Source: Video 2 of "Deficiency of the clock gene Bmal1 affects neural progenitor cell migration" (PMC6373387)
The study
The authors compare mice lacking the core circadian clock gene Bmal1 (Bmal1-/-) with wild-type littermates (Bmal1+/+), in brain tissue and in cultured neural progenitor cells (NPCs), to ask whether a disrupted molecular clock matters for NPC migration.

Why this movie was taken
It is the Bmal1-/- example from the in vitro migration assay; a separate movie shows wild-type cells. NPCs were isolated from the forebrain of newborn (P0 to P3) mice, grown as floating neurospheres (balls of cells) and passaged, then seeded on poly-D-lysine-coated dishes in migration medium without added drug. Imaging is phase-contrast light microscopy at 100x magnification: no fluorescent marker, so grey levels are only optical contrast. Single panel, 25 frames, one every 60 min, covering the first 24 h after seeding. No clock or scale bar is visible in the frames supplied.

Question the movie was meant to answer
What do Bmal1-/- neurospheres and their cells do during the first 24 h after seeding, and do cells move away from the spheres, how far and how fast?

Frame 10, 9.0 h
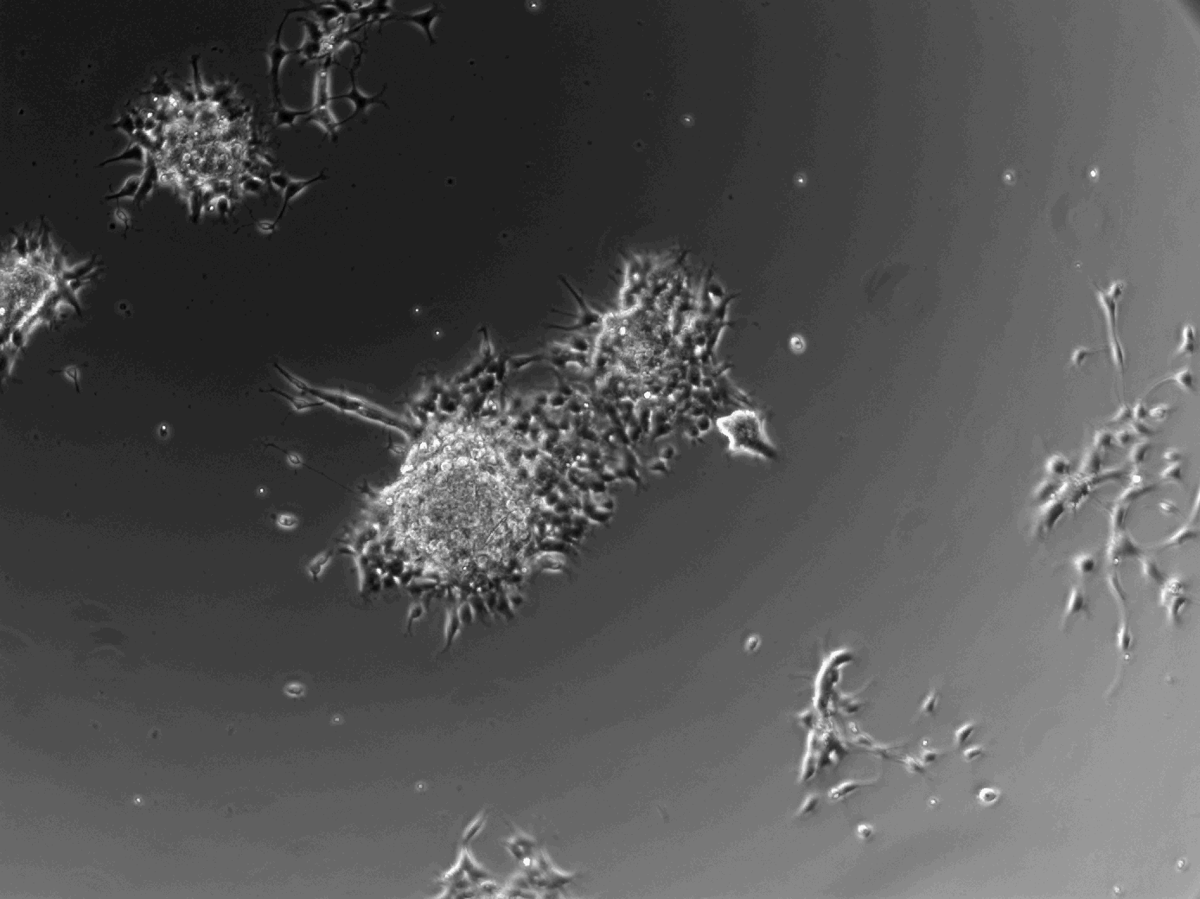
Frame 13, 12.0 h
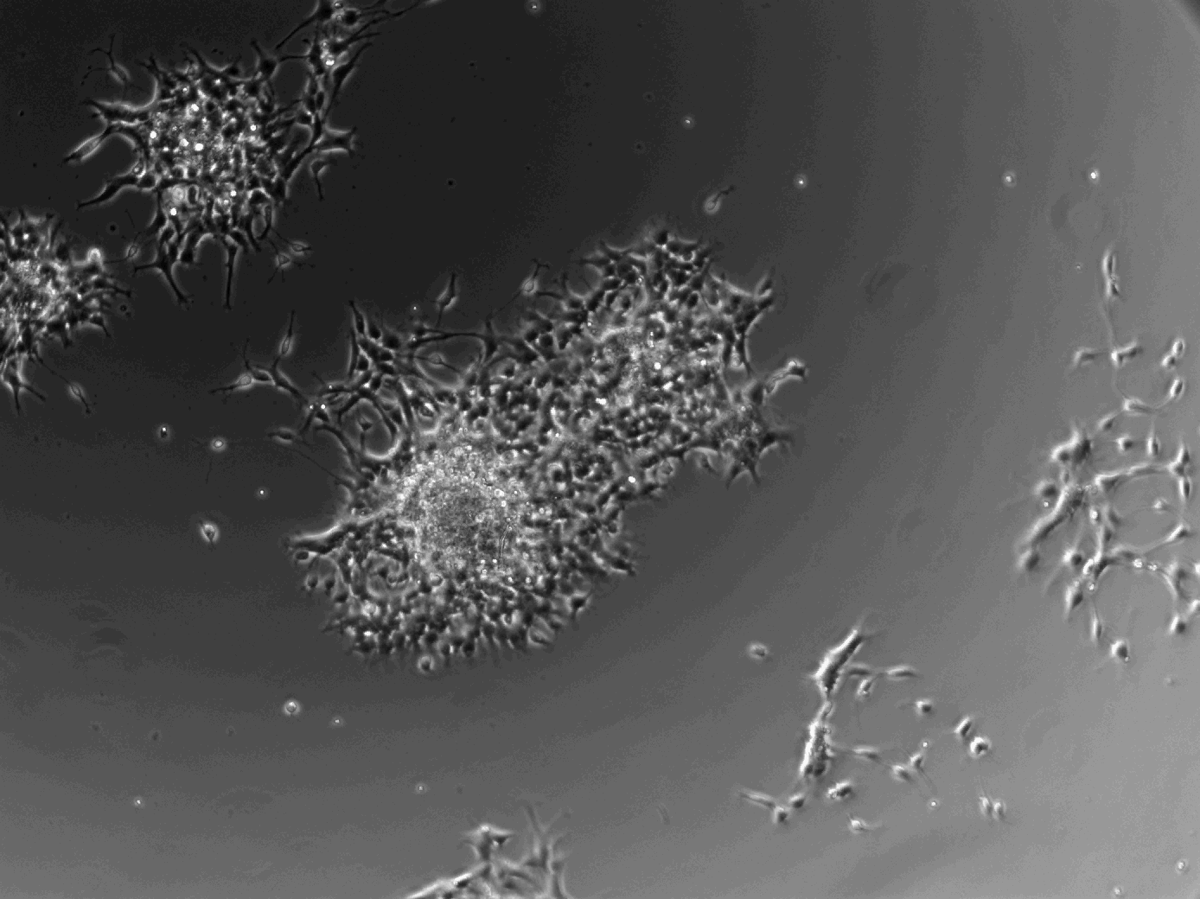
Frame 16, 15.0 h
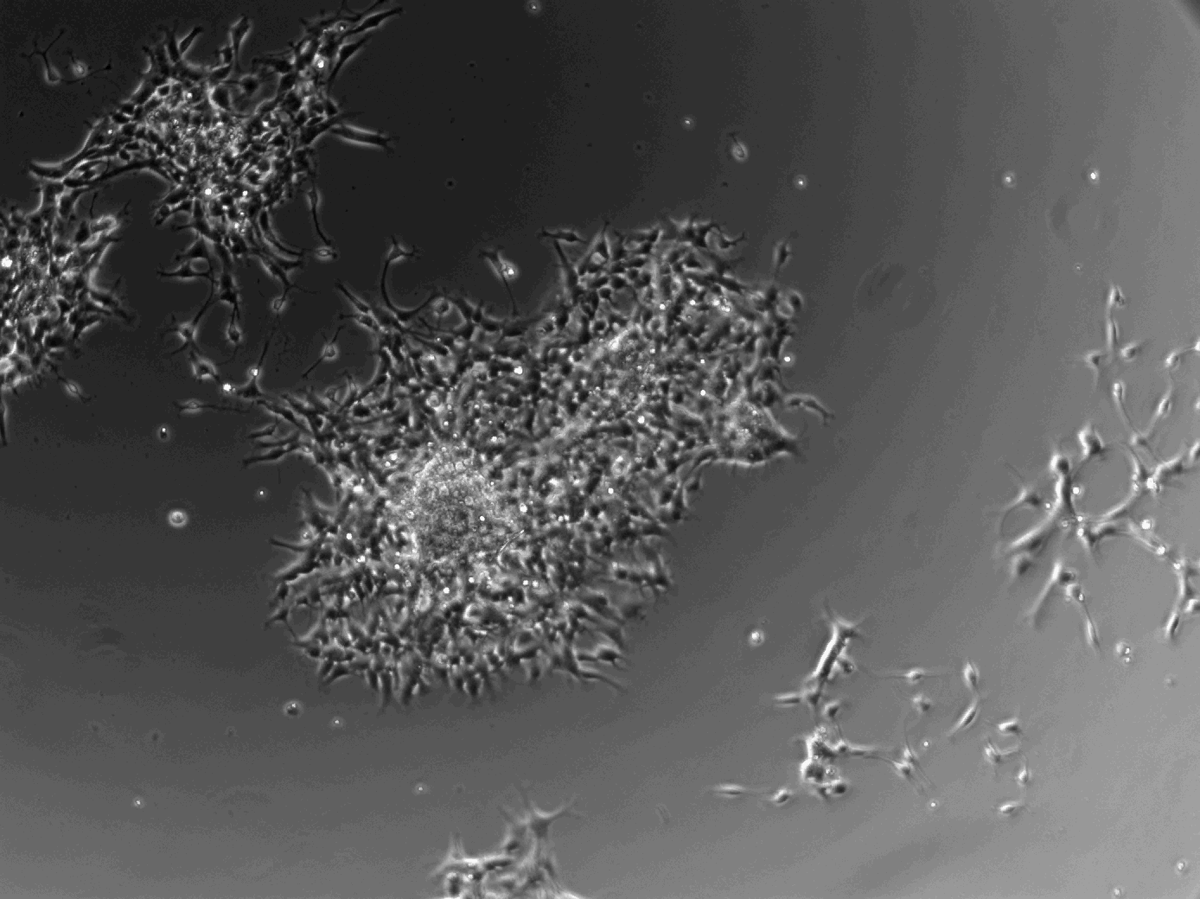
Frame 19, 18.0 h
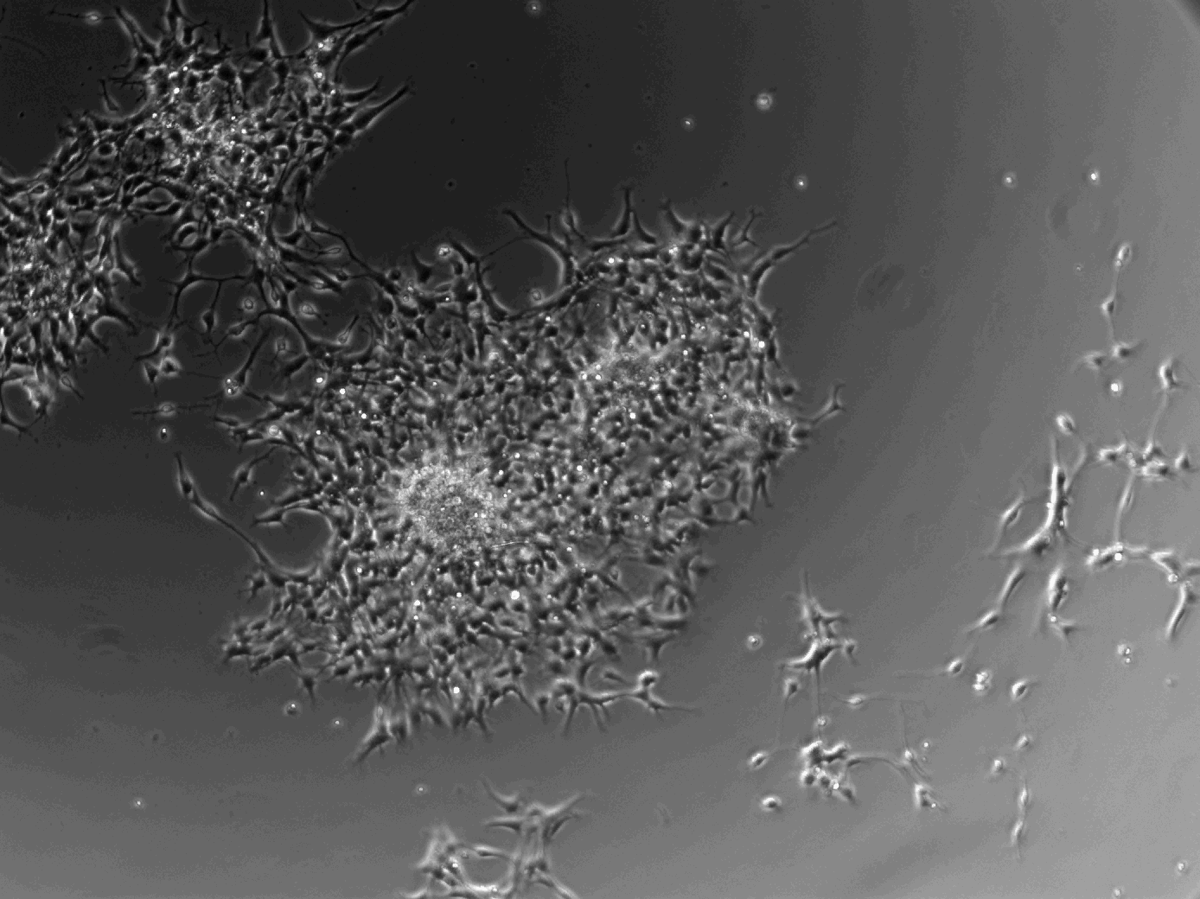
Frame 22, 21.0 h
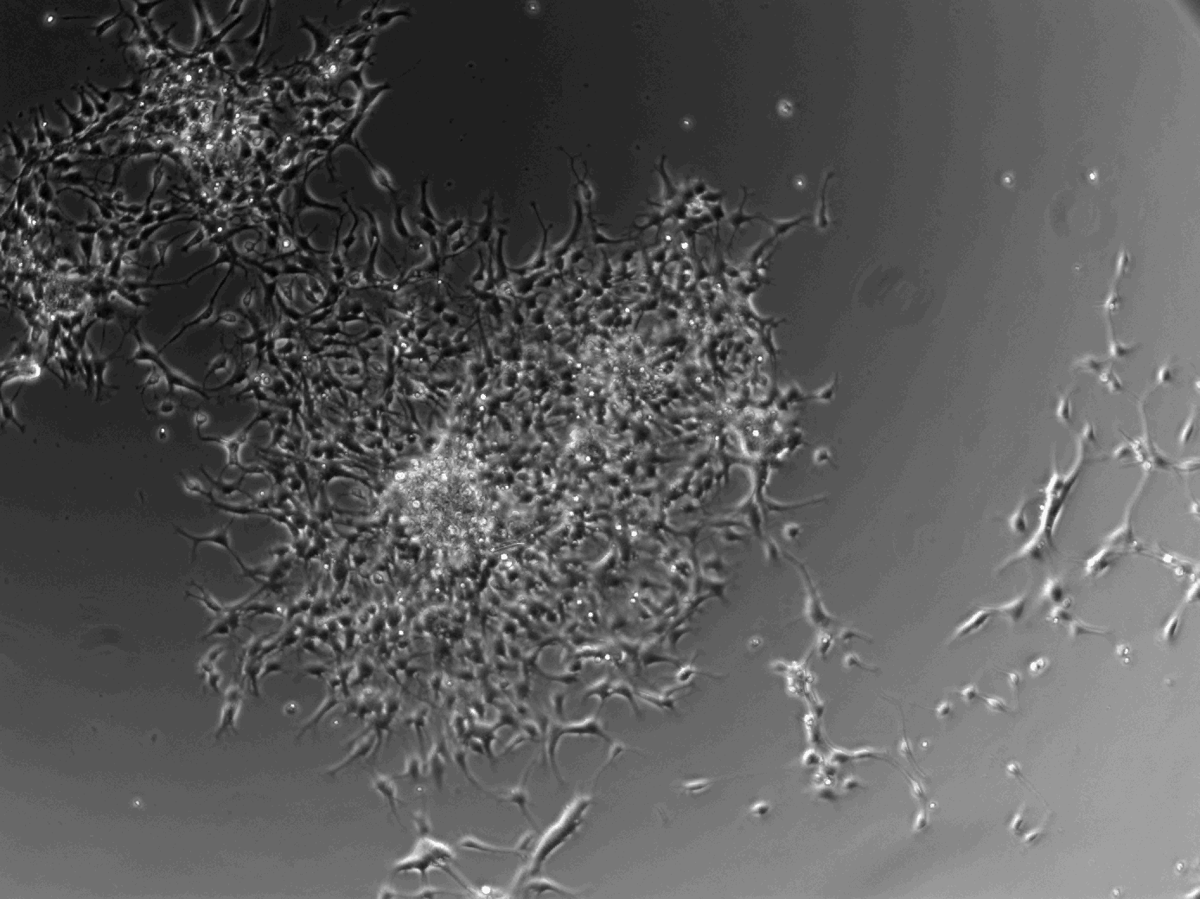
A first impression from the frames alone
The sheet gains ground by throwing cell chains across gaps and then filling the loops. Loops and curved chains enclose bare substrate at the upper edge at 11-12 h and later fill. At 17 h a thin chain spans the notch like a suspended bridge, and the notch fills by 18-19 h. The concave bay is bordered by a chain and a smooth arc before cells cross it by 21 h. The repeats suggest a mode of advance distinct from a uniform front: a few elongated cells set a scaffold, then neighbours invade. The curved edges hint at tension, as in bridged gaps in other cell sheets, but neither tension nor a supracellular cable is shown.

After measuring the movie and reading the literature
Cell loops show no clear gap-filling advantage
Brain progenitor cells spreading from clumps do form chains and loops around bare patches, but in this one movie the patches filled about as fast as open bays of similar shape, and loops or arcs also appeared in the three other movies, so the claim that bridging is a special way of advancing is not supported.

What cannot be tested comes first: no bridge was cut, no actomyosin labelled and no force measured, so neither a scaffold role nor tension is tested here. The test that can be run, whether enclosed gaps fill faster than similarly shaped open ground, does not support the proposed mode of advance.

When neurospheres settle, neural progenitors leave as elongated, branching cells that touch and form chains. In this Bmal1-/- movie neighbouring spheres merge, and from about 10 to 21 h the edge carries chains and rounded bare gaps. These are not drift or repeated frames. A two-cell chain spans the notch at 17 h and the left bay gains a smooth arc.

Enclosed ground is covered within an hour more often than open ground, 0.40 against 0.24, but it also has cells nearer on every side. After matching distance to cells and the surrounding geometry, about 38 linked holes (84 hole-frames) give 0.406 against 0.394, difference 0.012 (95% interval -0.047 to 0.103); a second threshold gives 0.002 (-0.055 to 0.135). Ground that had just become enclosed then filled at 0.358 against 0.430 for matched ground left open, a weak test with a wide interval.

Results pointing the other way remain. Coarser matching gave +0.08 to +0.24, intervals above zero. Full matching still leaves mostly positive estimates, up to +0.077 for fully surrounded pixels, with intervals including zero. A modest advantage is therefore not excluded; a large one is not seen.

Individual cases are mixed. The left notch compartment was shrinking before it was bridged; the right one enlarged for two hours and then filled; the left bay stalled about two hours. Of 77 larger holes, 42 shrank or closed, 21 grew and 14 reopened within an hour. Only 18-25% of ground gained was ever seen enclosed, though hourly frames can miss brief bridges.

Loops or arcs appear in 3 of 3 other movies, none with a detectable matched advantage, on few holes. The mutant field has more gaps but far more cells, and there is one field per condition, so nothing is claimed about genotype.

My best account (0.7) is that crowded, adherent cells enclose gaps incidentally and fill them at about the rate local geometry predicts. Crawling and crowding as the cause are inferred. The nearest opened paper shows curvature-dependent closure in epithelia. The source paper scores distance, velocity, detached cells and filopodia; its Fig. 6a appears to show this field with loops unmarked.

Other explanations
1. Bridge-first scaffold that speeds filling: about 0.15. For: left notch, positive point estimates above. Against: matched 1 h test near zero, prospective test negative in sign, right notch compartment enlarged after bridging. The decisive test (removing a bridge) cannot be run.
2. Tension-rounded arcs that hold a concave edge still; this concerns arc shape and can coexist with the main account: about 0.4. For: smooth walls, 1 bay stalled about 2 h. Against: one example; phase halos exaggerate smoothness; no actin, recoil or traction data.
3. Loops specific to Bmal1 loss or oxidative stress: about 0.05. For: most enclosed gaps in the main movie (up to 14). Against: it also has far more cell cover (0.75-0.80 vs 0.26-0.48 of the crops), and wild type has 4-7 enclosed gaps at frames 24-25.
4. Halo or segmentation artefact: about 0.05 for large loops, plain by eye; likely for some small holes.

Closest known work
Nearest opened: PMC4510701. Epithelial gaps of designed shape; edge speed depends on curvature, with actomyosin cables at concave edges and crawling at convex tips. Same: curved edges around bare substrate. Differs: epithelium with labelled actin and traction; here loose neural progenitors in phase contrast, with no force data.
PMC4309897 (opened): keratinocytes close non-adherent gaps by contractile cables; cites suspended epithelial bridges (that paper not opened). Differs: non-adherent gaps, whereas this dish is described as uniformly coated.
PMC4333314 (opened): mouse neurosphere cells form chains in an electric field and scatter without it. Same: neurosphere chains. Differs: no loop closure in the passages read.
Abstracts only: PMC12527913, PMC10482382, PMC7511357.
Left as new: only a description of loops and a matched negative test in neurosphere outgrowth. None of the searches returned such a description, and the search covers titles and abstracts only.

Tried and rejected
Measurements against my reading, kept in view: unmatched fill 0.40 vs 0.24; all-round matching by distance only, +0.08, +0.23, +0.24 for 3-6, 6-10 and 10-15 px (second threshold +0.08, +0.18, +0.18), all intervals above zero. I weight these less because opposite-wall distance was not matched and small or border-touching holes counted as open; with full matching the all-round difference is +0.037 to +0.077, intervals including zero.
Net advance per edge pixel (enclosed 0.8-0.9, open 1.3-1.8 px/h) favours my reading but is capped by small hole area, so not used.
Lowering minimum hole size to 200 px: +0.008 and +0.012. Resampling by frame: CI -0.044 to 0.087 and -0.064 to 0.061.
A check timed out and was rerun smaller. Cross-movie hole counts kept as presence only (banding, dust).

